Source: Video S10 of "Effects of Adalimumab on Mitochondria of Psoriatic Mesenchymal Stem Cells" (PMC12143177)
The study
The authors culture mesenchymal stem cells from skin biopsies of psoriasis patients and healthy people, and test how adalimumab, an antibody that blocks TNF-alpha, affects their mitochondria, with and without oxidative (H2O2) or inflammatory (LPS) stress.

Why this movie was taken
It is one of a set comparing control, psoriatic and adalimumab-treated psoriatic cells under stress. Here, patient cells given adalimumab (10 µg/mL, 72 h) are treated with H2O2 (200 µM; caption says 1 h). Single greyscale panel: epifluorescence of mito-cherry, a transfected mitochondria-targeted fluorescent protein; maximum-intensity z-projection, 60X. The clock runs 0 to 76 min; 20 frames, so about 4 min apart (the paper states acquisition every 2 min). The exact moment of H2O2 addition is not stated. Scale bar 10 µm.

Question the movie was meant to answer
Does the shape or arrangement of the mitochondria change during H2O2 treatment, and if so, how, when and where?

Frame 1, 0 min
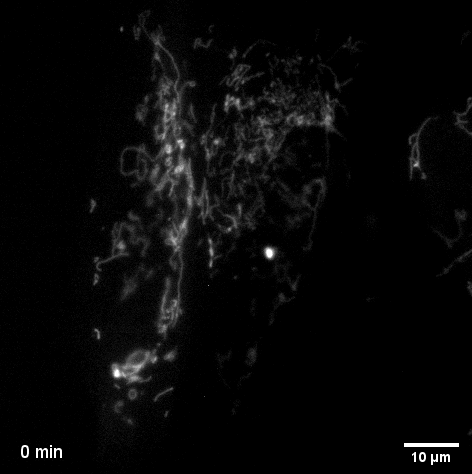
These patient-derived mesenchymal stem cells carry mito-cherry in their mitochondria, so the signal maps where these organelles lie and how they are shaped, not how well they respire. In cells of this kind, mitochondria are carried mainly along microtubules, while mitofusins and OPA1 fuse them and DRP1 divides them. The balance lets them share contents and isolate damaged pieces. H2O2 can tip it toward fission, swelling or rounding; the movie asks whether that happens in psoriatic cells after 72 h of TNF-alpha blockade.

At clock zero the mitochondria are still largely tubular. In one elongated territory, long filaments run bundled along a common axis, probably following microtubules. Beside it, a broader territory holds a finer, dimmer, crowded meshwork with thin strands reaching the periphery; these are probably two neighbouring cells, though no membrane marker confirms it. Filaments of another cell lie to the far side.

The population is already mixed: short isolated rods, small rings and a large loop sit among the tubules, and one very bright compact body lies apart, perhaps a condensed mitochondrion or mito-cherry collected in a lysosome. Because the moment of H2O2 addition is unknown, these forms cannot be assigned to oxidative stress, and overlap in the projection can mimic branching.

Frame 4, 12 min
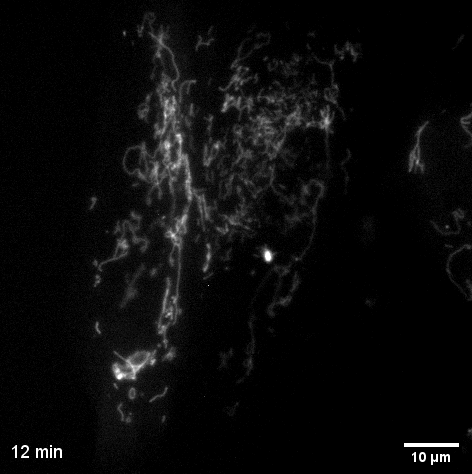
The mitochondria keep moving and reshaping over these 12 minutes, with no sign of wholesale fragmentation or swelling. The axial bundle holds its course, probably anchored along stable microtubules, and some of its bright swellings now look less distinct beside the tubules.

The broader territory is livelier. Its looped peripheral tubule reaches farther by 4 min, looks shorter at 8 min, then extends again. By 12 min a faint, thin strand runs toward the cell's far end, where only separate pieces were visible. Motor-driven pulling with end-to-end fusion could build it, but so could existing tubules entering better focus. Within the meshwork, a branched cluster forms and then disperses into short pieces, so local rearrangement runs both ways.

In the far cell, one filament group becomes more compact while another bends into an arc. The isolated bright body persists almost in place, unlike the mobile tubules. Any oxidative effect on shape is therefore not yet general, though respiration could change unseen.

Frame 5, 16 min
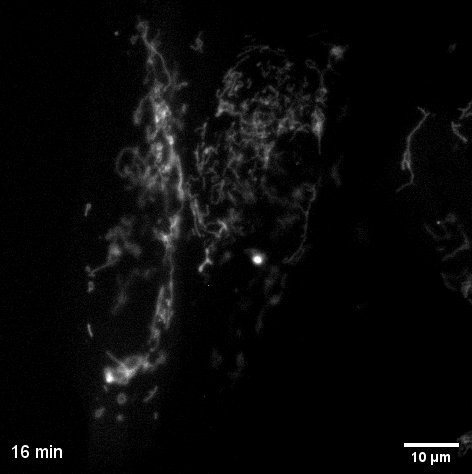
The mitochondria keep remodelling locally, and the clearest case argues against simple fragmentation. In the far cell, the compact, forked filament group opens into a longer branched tubule that gains several micrometres and a bent tail, probably through motor pulling along microtubules, perhaps with fusion to a neighbour. At the edge of the broader territory facing the axial bundle, a straight rod gives way to a forked form, by branching or by crossing another tubule.

The same territory also loses apparent continuity. The thin strand linking a bright peripheral cluster to the looped tubule now ends in a tapered tail, consistent with retraction or scission. The strand toward the far end is reduced to hazy patches, so its brief continuity at 12 min may owe more to focus than to fusion.

Below the axial bundle, small pieces look rounder, but this region and much of the bundle have blurred, so swelling cannot be claimed. The meshwork remains made of short, thin tubules, and the bright body stays put relative to its neighbours.

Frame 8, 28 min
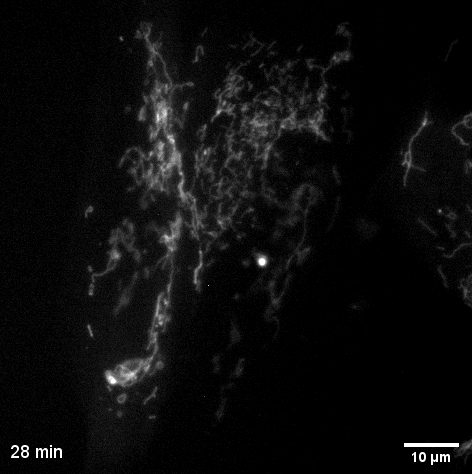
The mitochondria remain a motile, mostly tubular population, still with no general shift toward fragments. At the edge of the broader territory, the forked mitochondrion shortens into a compact rod of about 3.5 µm by 24 min, then stretches to about 6 µm, its tip advancing some 2 µm up to a dim piece that already lay beyond it. Motor pulling along a microtubule probably straightens it; it may only touch the dim piece, though fusion cannot be excluded. Nearby, the axial bundle now appears joined by a tubule to the basket of filaments at its end, where a gap persisted until 24 min, while the basket's projecting rod swings upright and then disappears, perhaps folding in.

Change elsewhere runs both ways: the large loop beside the bundle opens into an arc, the meshwork's outer arc breaks into short pieces, and the far cell's tubule replaces its bent tail with a side branch. The strand toward the far end is not restored: a faint length shows at 20 min, but separate, hazy pieces lie there at 24 and 28 min, so real separation or folding may have added to the focus loss at 16 min. One rounded piece below the bundle now resolves as a ring, so its roundness was not simple swelling; rings already existed at zero, so H2O2 need not have caused it.

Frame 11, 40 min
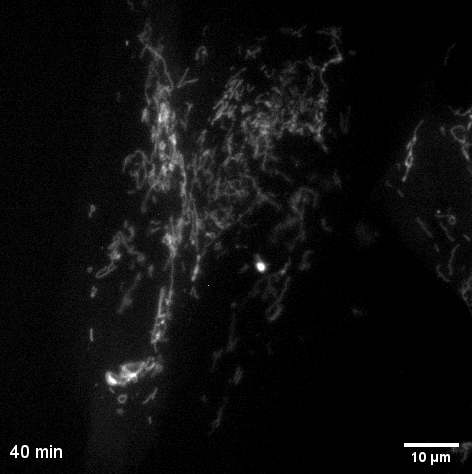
The mitochondria now show several local separations alongside growth, but the population stays largely tubular. The tubule joining the axial bundle to its basket gives way to a gap from 32 min on, so that join was short-lived: either fission, or contact without fusion. The dim piece at the neighbouring rod's tip spreads into a small foot at 32 min and stands clear by 36 min; because a dim piece lay there before, this is probably a contact ending, not a fragment newly cut off. Beside the bundle, the hooked tail lets go of the two-lobed piece at its tip and folds back into a narrow loop.

The far cell gives the better candidate for DRP1-type scission: its tubule ends in a bulb about 2 µm short of its 36 min tip, and a small piece lies where that tip had been. The tubule also loses its side branch and looks beaded.

Elongation runs in parallel. Along the meshwork's lower edge, a tubule of roughly 7 µm at 32 and 36 min becomes a straight strand of about 15 µm by 40 min, probably drawn along a microtubule. The far end of the looped tubule curls into a closed-looking loop.

Rounded bodies stand out within the bundle. Like the beading, they could be early stress responses, but similar forms preceded them, so H2O2 need not be the cause.

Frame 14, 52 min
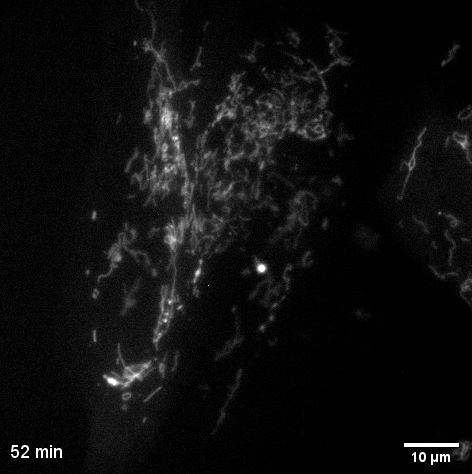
The mitochondria still divide, join and move locally, and the clearest sign of fragmentation so far stays confined to one tubule. Past the isolated bright body, the curled end of the looped tubule opens by 48 min and is a chain of beads and short pieces by 52 min. Pearling, perhaps promoted by H2O2, would explain this, but it need not end in fission: in fibroblasts with reduced fission, light on red mitochondrial dyes causes reversible pearling (PMC11853634). Uneven focus along a thin tubule is less likely but possible.

Other mitochondria move the opposite way. The far cell's beaded tubule straightens to about 15 µm by 44 min, so its beading was not a lasting stress response; by 52 min it sends a thin tail down to the place of a small free piece, with which it may have fused. Toward the broader territory's far end, two pieces become one strand of about 12 µm, probably by end-to-end fusion, and beside the bundle the folded loop opens into a curved tail.

Links can also be brief. Near the top of the axial bundle, a side branch now standing apart from the main tubule spans about 6 µm to a free hooked piece at 44 min, and that bridge is gone by 48 min. The 15 µm strand loses its outer half by 44 min while about 6 µm remains. Bright granules sharpen within the bundle, yet its long tubules persist.

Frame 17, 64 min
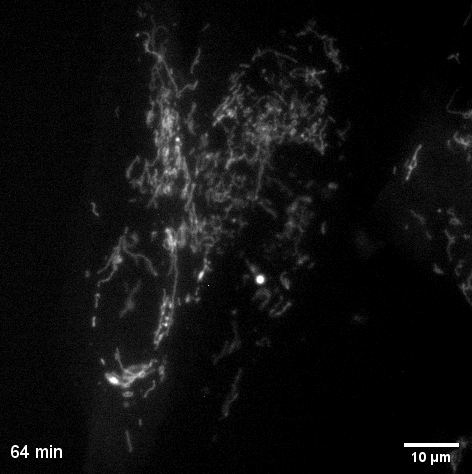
The mitochondria still join, part and extend side by side, and no fragmentation spreads through the cells. Beside the lower axial bundle, a bright, swollen mitochondrion lengthens to nearly 7 µm by 56 min and its signal rises by about half; at 60 min it is about 4 µm long with its earlier signal, and a bright piece lies near its end. It probably joined or overlapped a neighbour that lay near the bundle at 52 min, then parted from it, like the fusion-then-fission pairs recorded in other cells (PMC3359327). The parting could be DRP1-type scission.

The beaded chain past the bright body does not go on to dots; it gives way to arcs and a hairpin, so that pearling led neither to lasting rounding nor to loss. The 12 µm strand appears split again at 56 and 60 min, then reads as one strand of about 9 µm by 64 min. A straight strand hanging from the meshwork, already present at 52 min, reaches about 8 µm, probably along a microtubule.

The far cell's slender tubule shortens by almost half before 56 min and stays compact. A small piece remains where its tail tip had been, so the tail probably let go of it, by scission or by retraction after mere contact.

The bright body now drifts about 2 µm away from the meshwork, with a thin tubule trailing from it.

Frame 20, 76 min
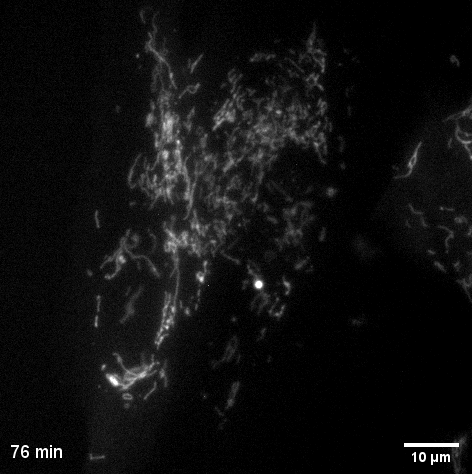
The mitochondria end the movie as they began, a mobile, mixed but largely tubular population, with fission-like and fusion-like events still occurring locally. Near the top of the axial bundle, a side branch that met the main tubule at 64 min separates and curls into a free piece, by scission or by losing contact; it had come off and returned before. On the bundle's outer side, by contrast, two short rods meet end to end and read as one thin rod at 68 and 72 min, yet a gap shows between them again at 76 min, so this was contact or brief fusion.

The swollen mitochondrion coils into a compact, ring-like form. The dim piece below it draws out into a thin rod at 68 min and is a row of small beads by 72 min, another local pearling or fission candidate. The straight strand still hangs from the meshwork but blurs, and the far cell's compact tubule regrows a bent tail, so its shortening was reversible. A lone rod below the basket probably travels about 6 µm, bending as it goes.

Any H2O2 effect on shape therefore stays local; this movie alone cannot show that adalimumab protects.

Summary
Mitochondria in these adalimumab-treated patient cells form a dynamic network: motors probably move tubules along microtubules, while fusion and fission balance joining against separation. Mito-cherry shows their shape and position, not their respiration. At 0 min, an axial bundle lies beside a crowded meshwork, with rods, rings and loops already present.

By 16 min, the far cell's compact filaments have opened into a long branched tubule. At 28 min a tubule joins the bundle to its basket, and by 32 min the link is gone. A straight strand reaches about 15 µm along the meshwork at 40 min and is about 6 µm by 44 min. At 52 min, a looped tubule has become a beaded chain, while two pieces farther along form one strand of about 12 µm, which appears split again at 56 min. A swollen mitochondrion beside the lower bundle lengthens at 56 min and is short again at 60 min. At 76 min, the bundle, the meshwork and a mostly tubular population persist.

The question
Partly answered. Mitochondria change shape and arrangement throughout, but locally and in both directions, with no general fragmentation, swelling or collapse around the nucleus. Mean tubule width stays near 0.85 µm; piece length fluctuates between about 7 and 11 µm (10.8 at 0 min, 8.6 at 76 min). The piece count rises by about a quarter, but visible total length rises too, so better detection may explain it. In the companion movie of healthy cells under H2O2 (Video S2), the same measures show piece length halving and width growing by about a quarter, as mitochondria shorten and round up. In other cell lines, 200 µM H2O2 also fragments the network (PMC6272060).

The best fission-like changes here are the far cell's shortened tail (40 and 56 min), the beaded chain (52 min) and the beads beside the lower bundle (72–76 min); several others look like brief contacts that end. With one field per group, no known H2O2 addition time and no untreated baseline, neither an H2O2 effect nor adalimumab protection can be assigned. Focus and projection overlap make some joins and breaks uncertain.

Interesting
1. Many links are short-lived: the bundle-to-basket tubule (28 min), the side branch's bridge (44 min), the far cell's tail (52 min) and the 12 µm strand (52 min) each last about one frame. They could be kiss-and-run fusion, known in other cells (PMC3359327), or mere contact. Confidence is moderate that the links are brief, low that contents mix. A photoactivatable matrix protein would show mixing.

2. Beading may be reversible. The far cell's tubule looks beaded at 40 min and straight at 44 min; the other beaded chain later gives way to arcs. Calcium, osmotic change, tension, incomplete fission or excitation light (PMC11853634) could cause it. Confidence is moderate for the first, low for the second. Fast volumetric imaging with DRP1 and calcium reporters, plus a light-dose control, would test it.

3. Bright granules within the lower axial bundle brighten by about 40% over the movie without becoming more numerous, while its tubules persist. They could be matrix condensations, local swellings or small mitochondria lying on the tubules. Confidence is low, because focus also sharpened. Outer-membrane and DNA labels with super-resolution imaging would distinguish them.

4. The very bright compact body persists throughout and shifts by about 2.5 µm between 52 and 76 min, trailing a thin tubule. It may be a mitolysosome or a condensed mitochondrion; persistence is certain, identity is not. LAMP1 labelling, mt-Keima and correlative electron microscopy would identify it.

